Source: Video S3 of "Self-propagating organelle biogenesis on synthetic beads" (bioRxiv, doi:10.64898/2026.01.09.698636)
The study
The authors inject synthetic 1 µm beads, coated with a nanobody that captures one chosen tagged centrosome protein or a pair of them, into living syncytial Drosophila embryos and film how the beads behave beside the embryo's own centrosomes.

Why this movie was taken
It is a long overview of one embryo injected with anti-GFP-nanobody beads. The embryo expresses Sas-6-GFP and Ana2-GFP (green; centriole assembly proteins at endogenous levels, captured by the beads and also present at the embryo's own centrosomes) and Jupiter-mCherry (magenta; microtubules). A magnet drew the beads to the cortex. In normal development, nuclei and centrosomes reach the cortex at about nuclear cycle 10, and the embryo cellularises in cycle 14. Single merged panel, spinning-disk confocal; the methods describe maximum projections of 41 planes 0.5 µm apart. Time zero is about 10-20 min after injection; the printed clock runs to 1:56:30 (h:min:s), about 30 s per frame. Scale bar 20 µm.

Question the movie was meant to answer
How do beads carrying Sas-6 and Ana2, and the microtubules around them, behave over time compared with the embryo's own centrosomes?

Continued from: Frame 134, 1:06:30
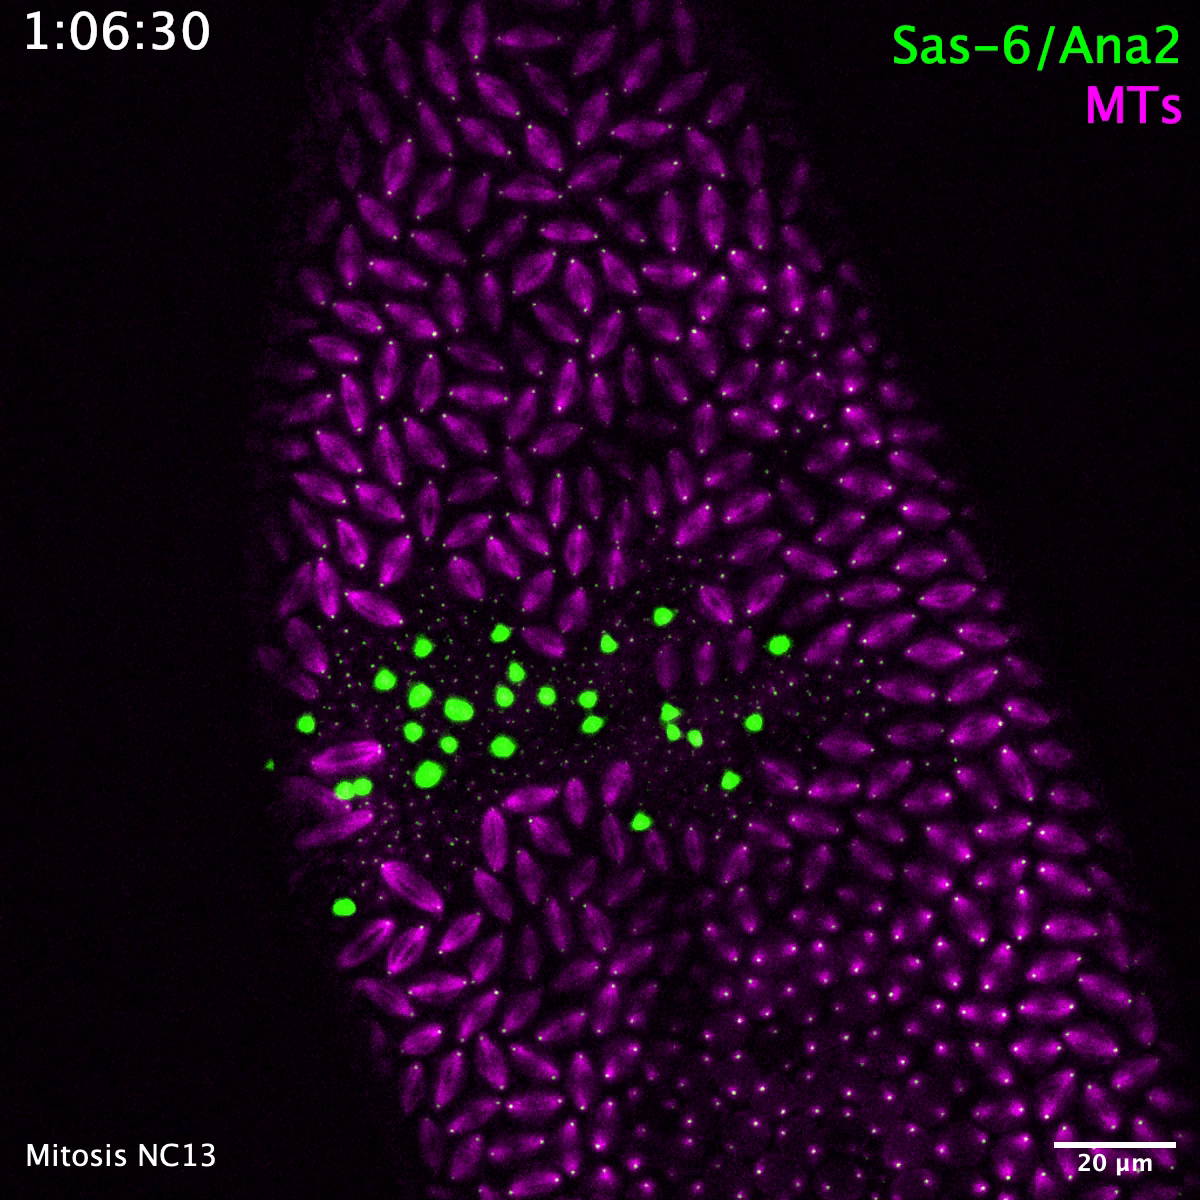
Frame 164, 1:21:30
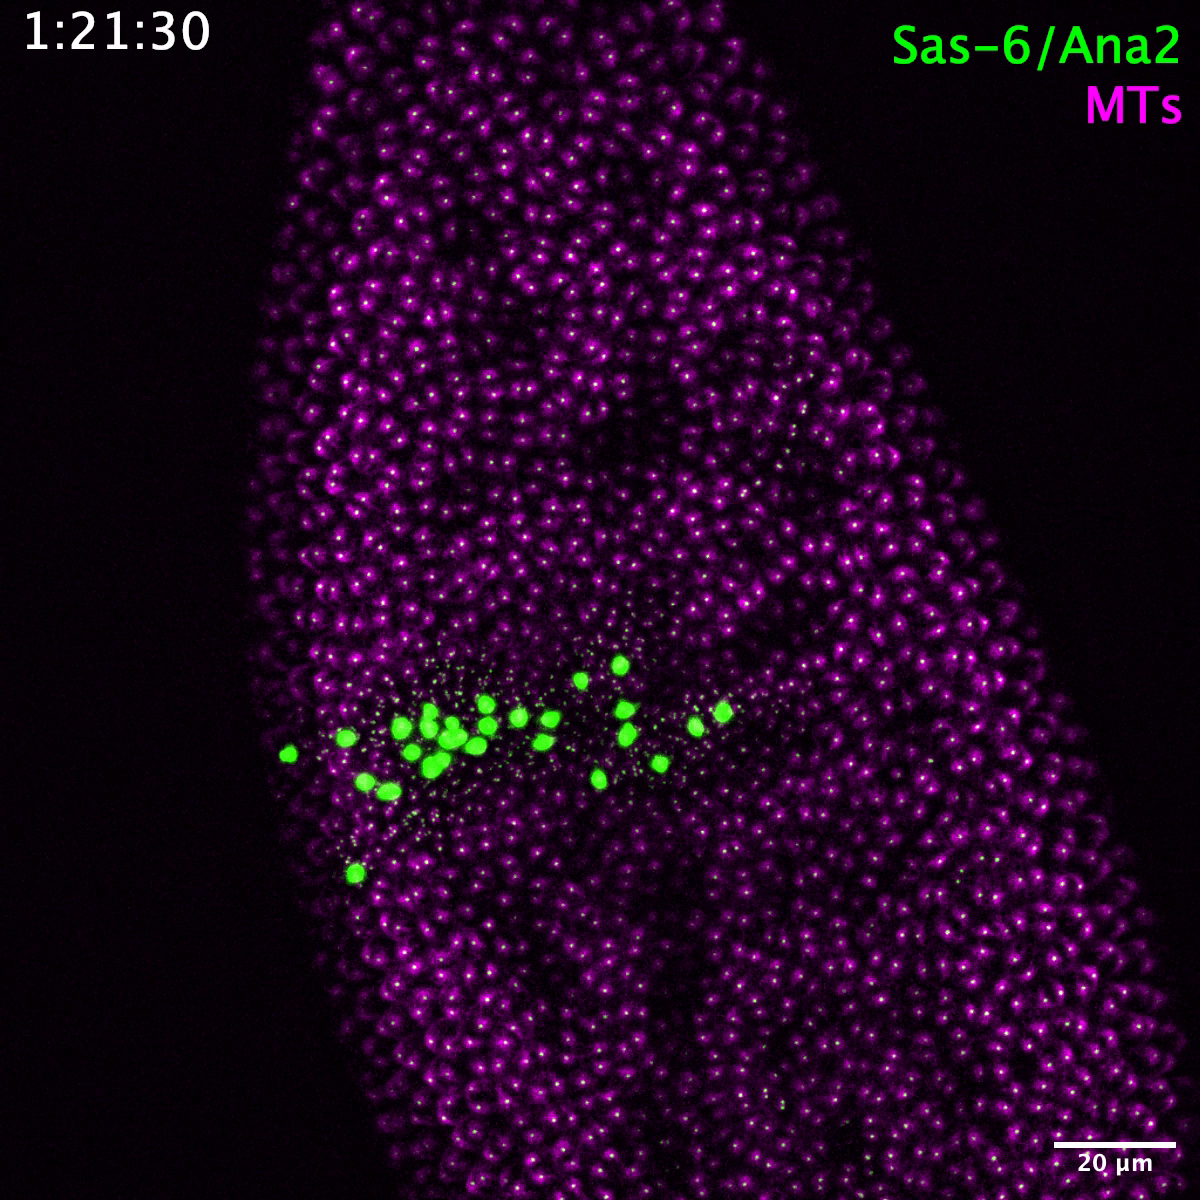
The embryo completes mitosis 13 and enters interphase 14, the long cycle in which it normally cellularises. At 1:09:00 many spindles are elongated or have midzones, while the late-entering pocket still has compact spindles. By 1:11:30 midzones persist mainly on one side, so timing remains regional. By 1:14:00 endogenous centrosomes organise asters across the cortex. The pattern then stays almost unchanged to 1:21:30, fitting a prolonged interphase, although cellularisation itself cannot be seen.

The mitotic-exit flow returns and reshapes the bead zone. Many beads are swept toward one edge of the embryo until about 1:10:30, then partly back. The zone, about 28 µm along the embryo's long axis in metaphase, widens to about 35 µm at 1:09:00, narrows to about 23 µm by 1:12:30 and settles near 20 µm. Most of this happens within minutes, favouring flow and recoil; crowding by the doubled nuclei probably holds the beads together afterwards.

Sas-6/Ana2 dots among the beads rise again by about half and then level off, as if they had duplicated once more. Many carry Jupiter, but less than half that of neighbouring centrosomes. Several beads regain modest Jupiter, a fifth recovery.

Small Jupiter-poor Sas-6/Ana2 clusters also lie far from the beads, some where spindles were sparse, perhaps centrosomes left by lost nuclei. Dots alone therefore do not prove bead origin.

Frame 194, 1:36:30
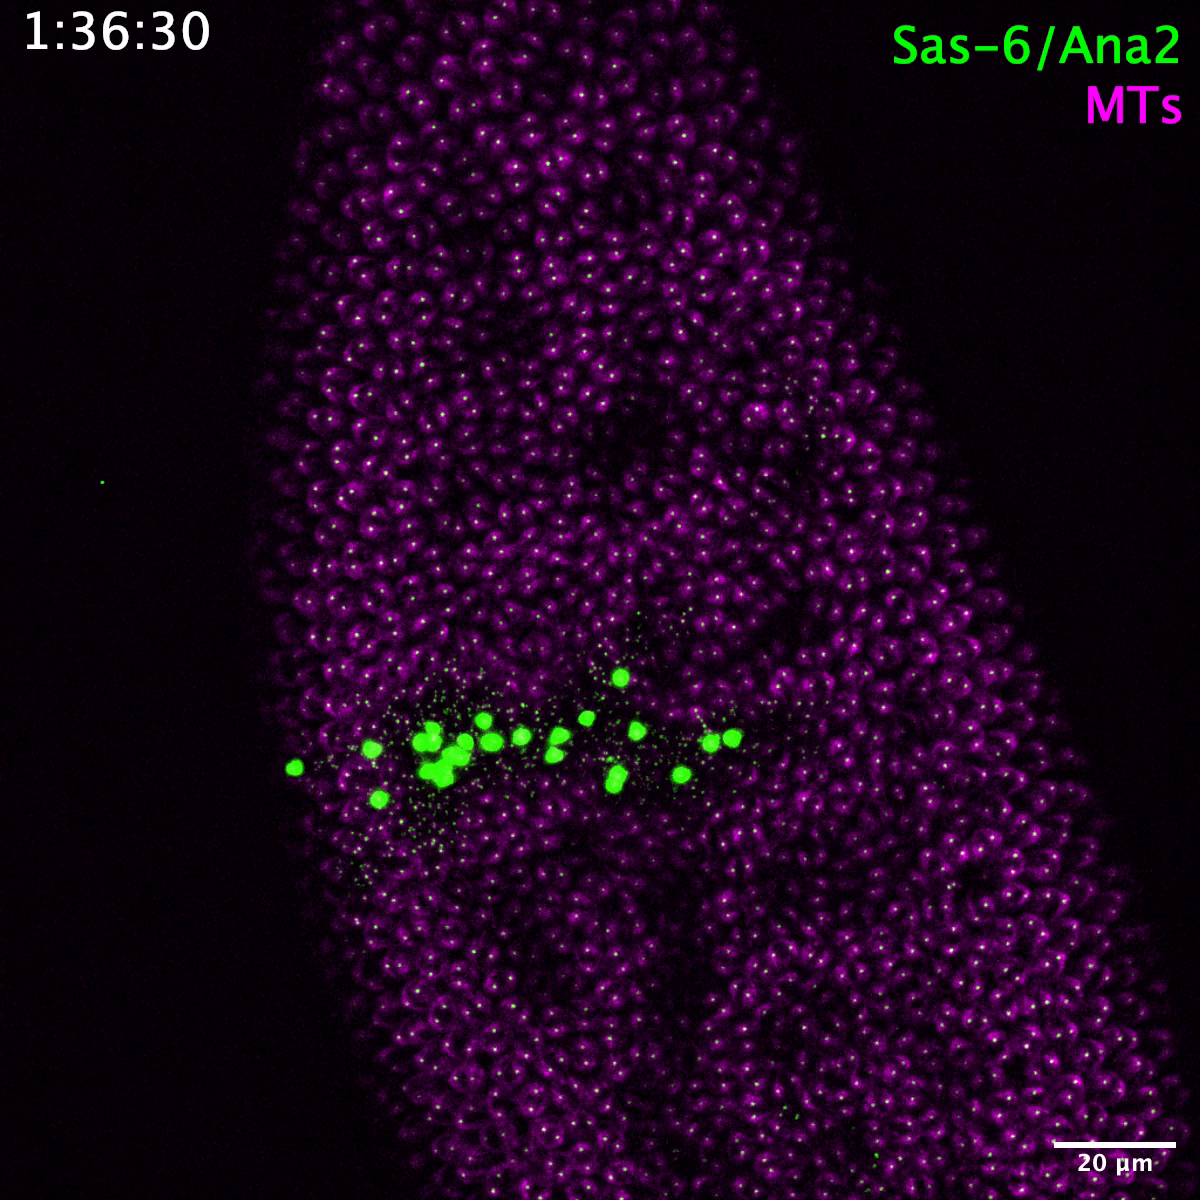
The embryo stays in a long interphase, now over 20 minutes without spindles and so longer than the whole previous cycle, which strengthens the assignment to cycle 14. Its microtubules reorganise gradually, most clearly after about 1:29:00: bright Jupiter foci at the endogenous centrosomes weaken, leaving crescents and partial rings around nuclei with Sas-6/Ana2 dots still beside them. The centrosomes are probably nucleating less as microtubules form the perinuclear baskets known from cellularisation. Bleaching or focus may dim Jupiter, but would not explain the new shape.

The small Sas-6/Ana2 dots among the beads persist without obvious multiplication, as expected if they duplicate once per cycle. They lose Jupiter more completely than the endogenous centrosomes, perhaps because they lack nuclei or hold less organising material. Most beads are also Jupiter-poor, so this decline does not require mitotic entry.

One edge bead shrinks from view and is gone by 1:34:00, probably sinking out of the imaged depth.

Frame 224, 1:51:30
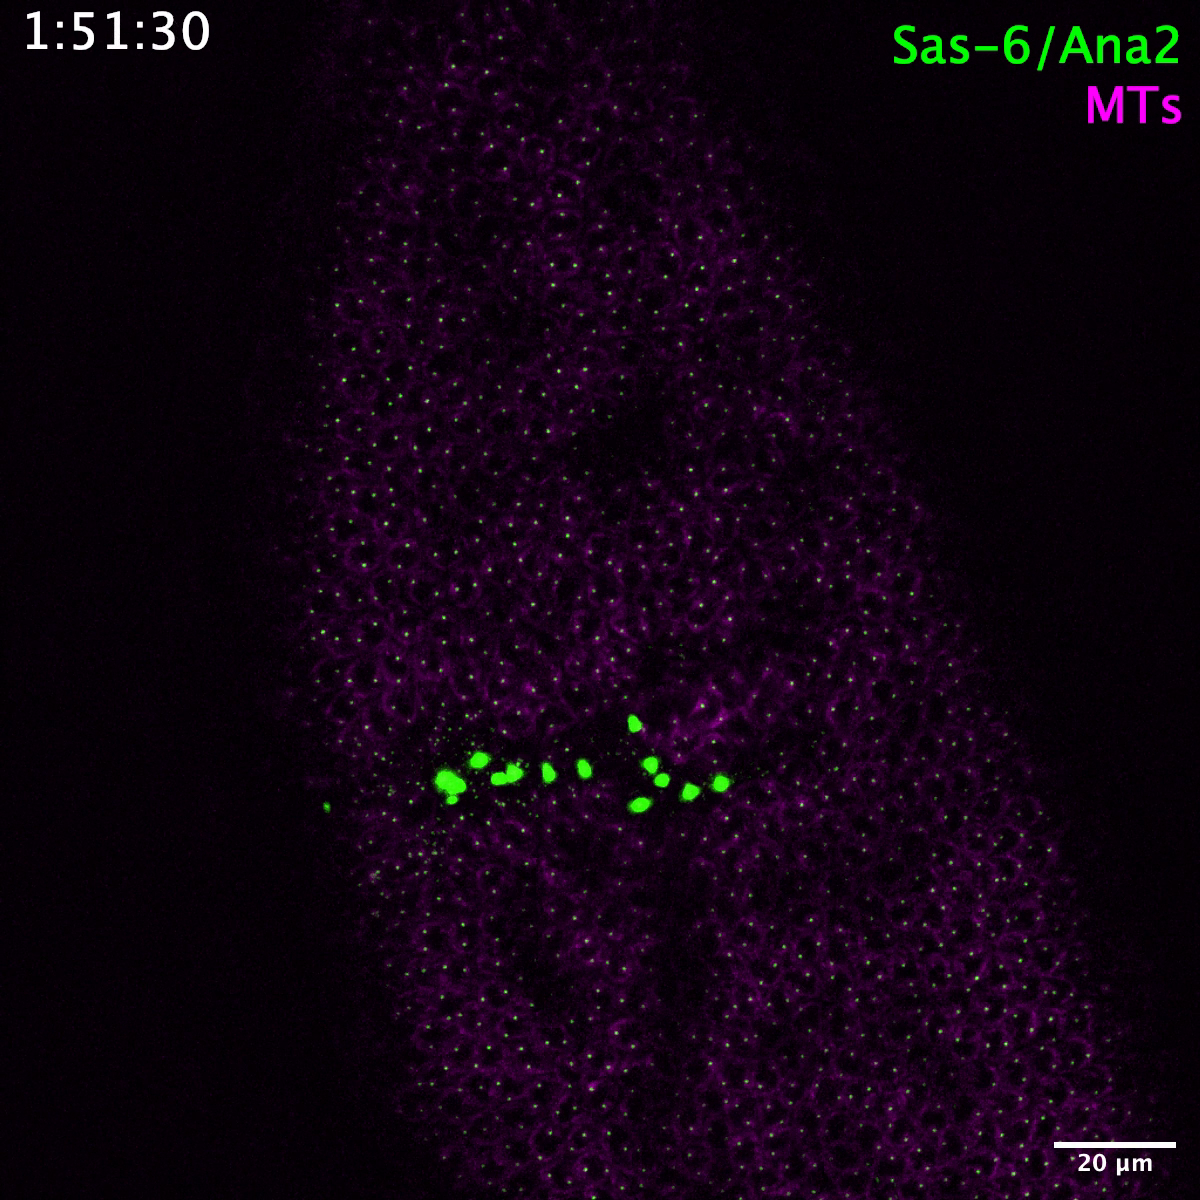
The embryo remains in a spindle-free interphase, now over 35 minutes long, as expected for cycle 14. Its endogenous centrosomes gradually lose their bright Jupiter foci, while regularly spaced Sas-6/Ana2 dots persist beside dark nuclei ringed by thin, faint Jupiter. Centrosomal nucleation therefore seems to decline without centriole loss, though bleaching or depth probably adds to the general dimming. These rings fit perinuclear baskets, but furrows cannot be seen.

The bead zone thins and narrows, from about 20 to 13 µm along the embryo's long axis. Edge beads shrink and disappear, the large clump dwindles and the small dots around it become sparse, while endogenous dots nearby stay clear. Beads and dots are probably sinking below the imaged depth, perhaps excluded as the cortex organises around nuclei. The embryo's outline also narrows, so a focus shift may contribute, especially at its edge.

Beside the central beads, Jupiter stays brighter and disordered, possibly around crowded or tilted nuclei. The remaining beads build no visible asters.

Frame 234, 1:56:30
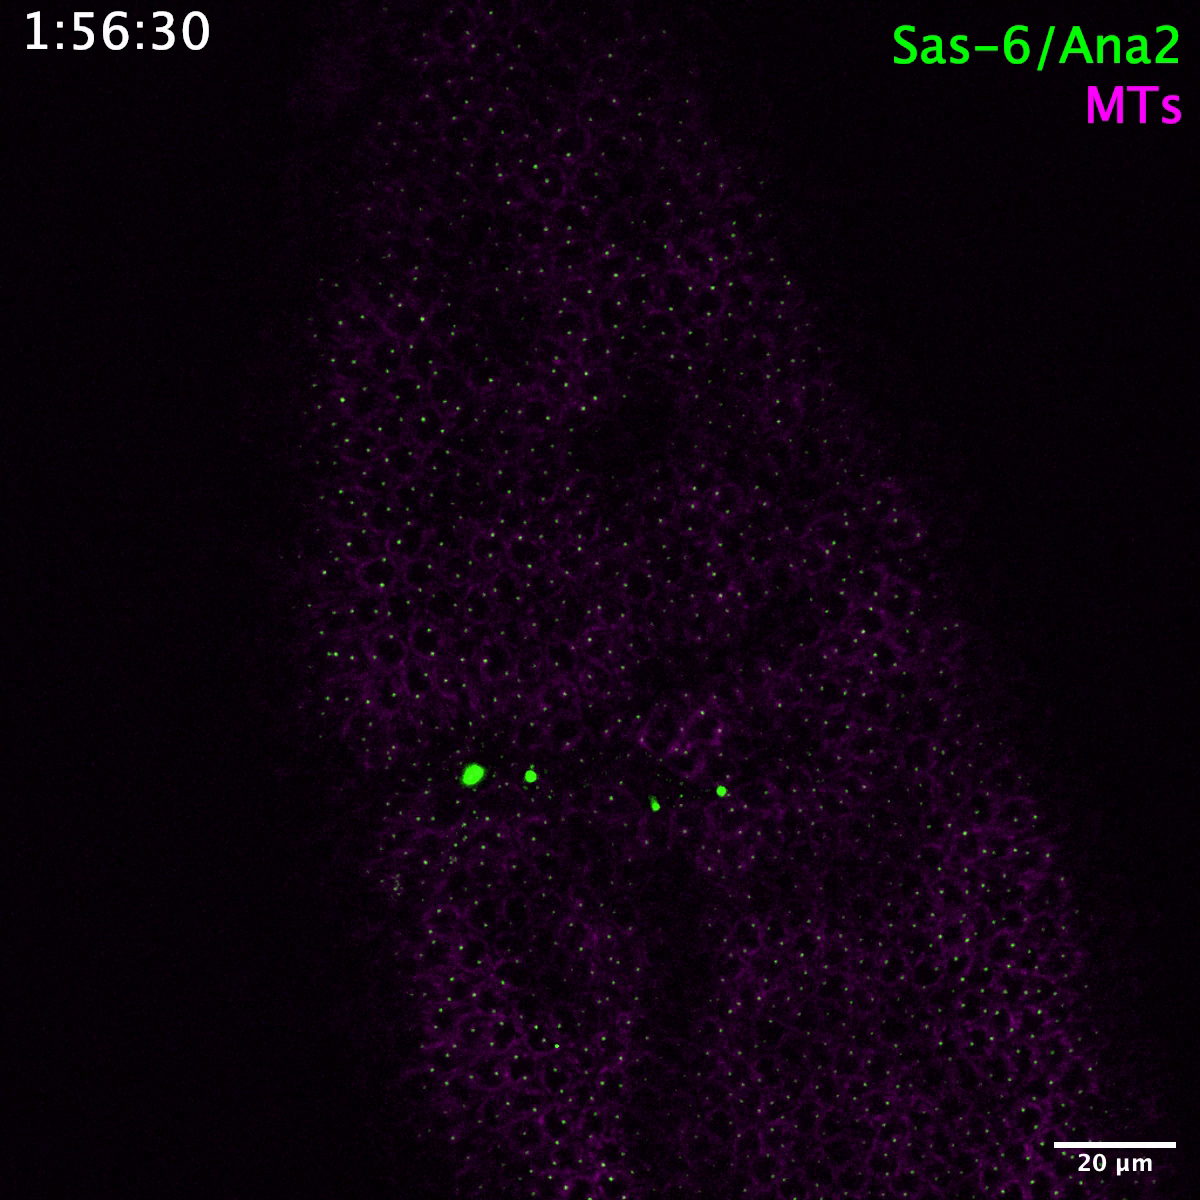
The embryo remains in its long interphase, now over 40 minutes without spindles, and clears most of the remaining beads from the imaged cortex. About a dozen beads and clumps dwindle to four, fastest between 1:53:00 and 1:55:00. They shrink one by one almost in place, the largest clump lasting longest. Sinking explains this better than loss of Sas-6/Ana2 or bleaching, because endogenous dots nearby stay clear. The embryo's outline now barely changes, which weakens a focus shift as the main cause, though a small one could hide deeper beads. The small dots around the beads also become sparser.

Beside the vanished central beads, the disordered Jupiter resolves into bright rings around a few dark nuclei, supporting my suggestion of crowded or tilted nuclei there. Elsewhere, nuclei keep faint Jupiter rings and Sas-6/Ana2 dots, consistent with perinuclear baskets, though furrows remain unseen.

The last beads still hold Sas-6/Ana2 but build no asters, so retaining these proteins is not enough to sustain strong nucleation in this late interphase.

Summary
The syncytial embryo runs its nuclei and centrosomes on a shared cell-cycle clock, and beads loaded with Sas-6/Ana2 partly follow it. At 00:00, before nuclei reach the cortex, many beads already carry Jupiter caps or tufts, which rise and fall about every 7-8 minutes. Asters fill the cortex by about 22:30-24:00. Spindles then assemble near 27:00, 36:30, 48:00 and 1:05:00 (mitoses 10-13), in regional waves, at lengthening intervals and shrinking sizes. At each mitosis beads lose most Jupiter and later regain some, less each cycle, while Sas-6/Ana2 stays abundant; falling Cdk activity at exit probably permits the recovery. From about 16:00 small Jupiter foci separate from the beads. In interphase 11 they become asters with central Sas-6/Ana2 dots, and from interphase 12 dots pair, separate and multiply in step with endogenous centrosomes. Spindles nearby become multipolar or irregular, and by 48:30 the bead zone has almost none, probably because damaged nuclei were lost. In the long interphase 14 the dots stop multiplying, and endogenous centrosomes lose their bright Jupiter foci but keep Sas-6/Ana2 beside ringed nuclei. Most beads disappear from the imaged cortex by 1:56:30, probably by sinking.

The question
Beads carrying Sas-6/Ana2 organise microtubules early (00:00), and some hold asters by 24:00, in step with the cell cycle. Unlike endogenous centrosomes, which keep focused microtubules at spindle poles, most beads become Jupiter-poor in mitosis (29:30, 39:30, 51:30), and their recoveries weaken. Only occasionally does a bead act as a pole, as in the three-pointed array at 29:30. The beads' main lasting product seems to be the free, centrosome-like particles: around 32:00 those with dots hold about as much Jupiter as endogenous centrosomes, but in later cycles progressively less. In the study's companion movies, Plk4-loaded beads on the same nanobody build no comparable asters, so the nanobody surface alone is not enough, and Ana2-loaded beads are also surrounded by free foci and dots, so loading both proteins may not be essential. This movie cannot show whether the particles contain true centrioles.

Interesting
First, the particles gain Sas-6/Ana2, split into pairs and increase in interphases 12, 13 and early 14, then level off. I am fairly confident that they duplicate like centrosomes and that many come from beads; centrosomes left by lost nuclei could contribute. Lineage tracking, Asl and Sas-4 markers, electron microscopy and Plk4 inhibition would test this.

Second, three-pointed arrays beside dividing neighbours fail to elongate, yet disassemble soon after (by about 32:00 and 41:30). Multipolar geometry probably blocks division without a sustained checkpoint arrest. I am fairly confident of the behaviour, less of the cause. Histone, kinetochore and Mad2 markers, plus a checkpoint mutant, would separate these.

Third, spindles and beads move outward by several micrometres, up to about 9-10 µm, at the exits from mitoses 10 and 11. Spindles spread less at 52:00, and beads are swept sideways at the exits from mitoses 12 and 13 before moving partly back. Contraction of the cortex or cytoplasm could drive this. I am confident of the motion, unsure of the driver. Imaging myosin and yolk flow in injected and uninjected embryos, with Rho-kinase inhibition, would test it.

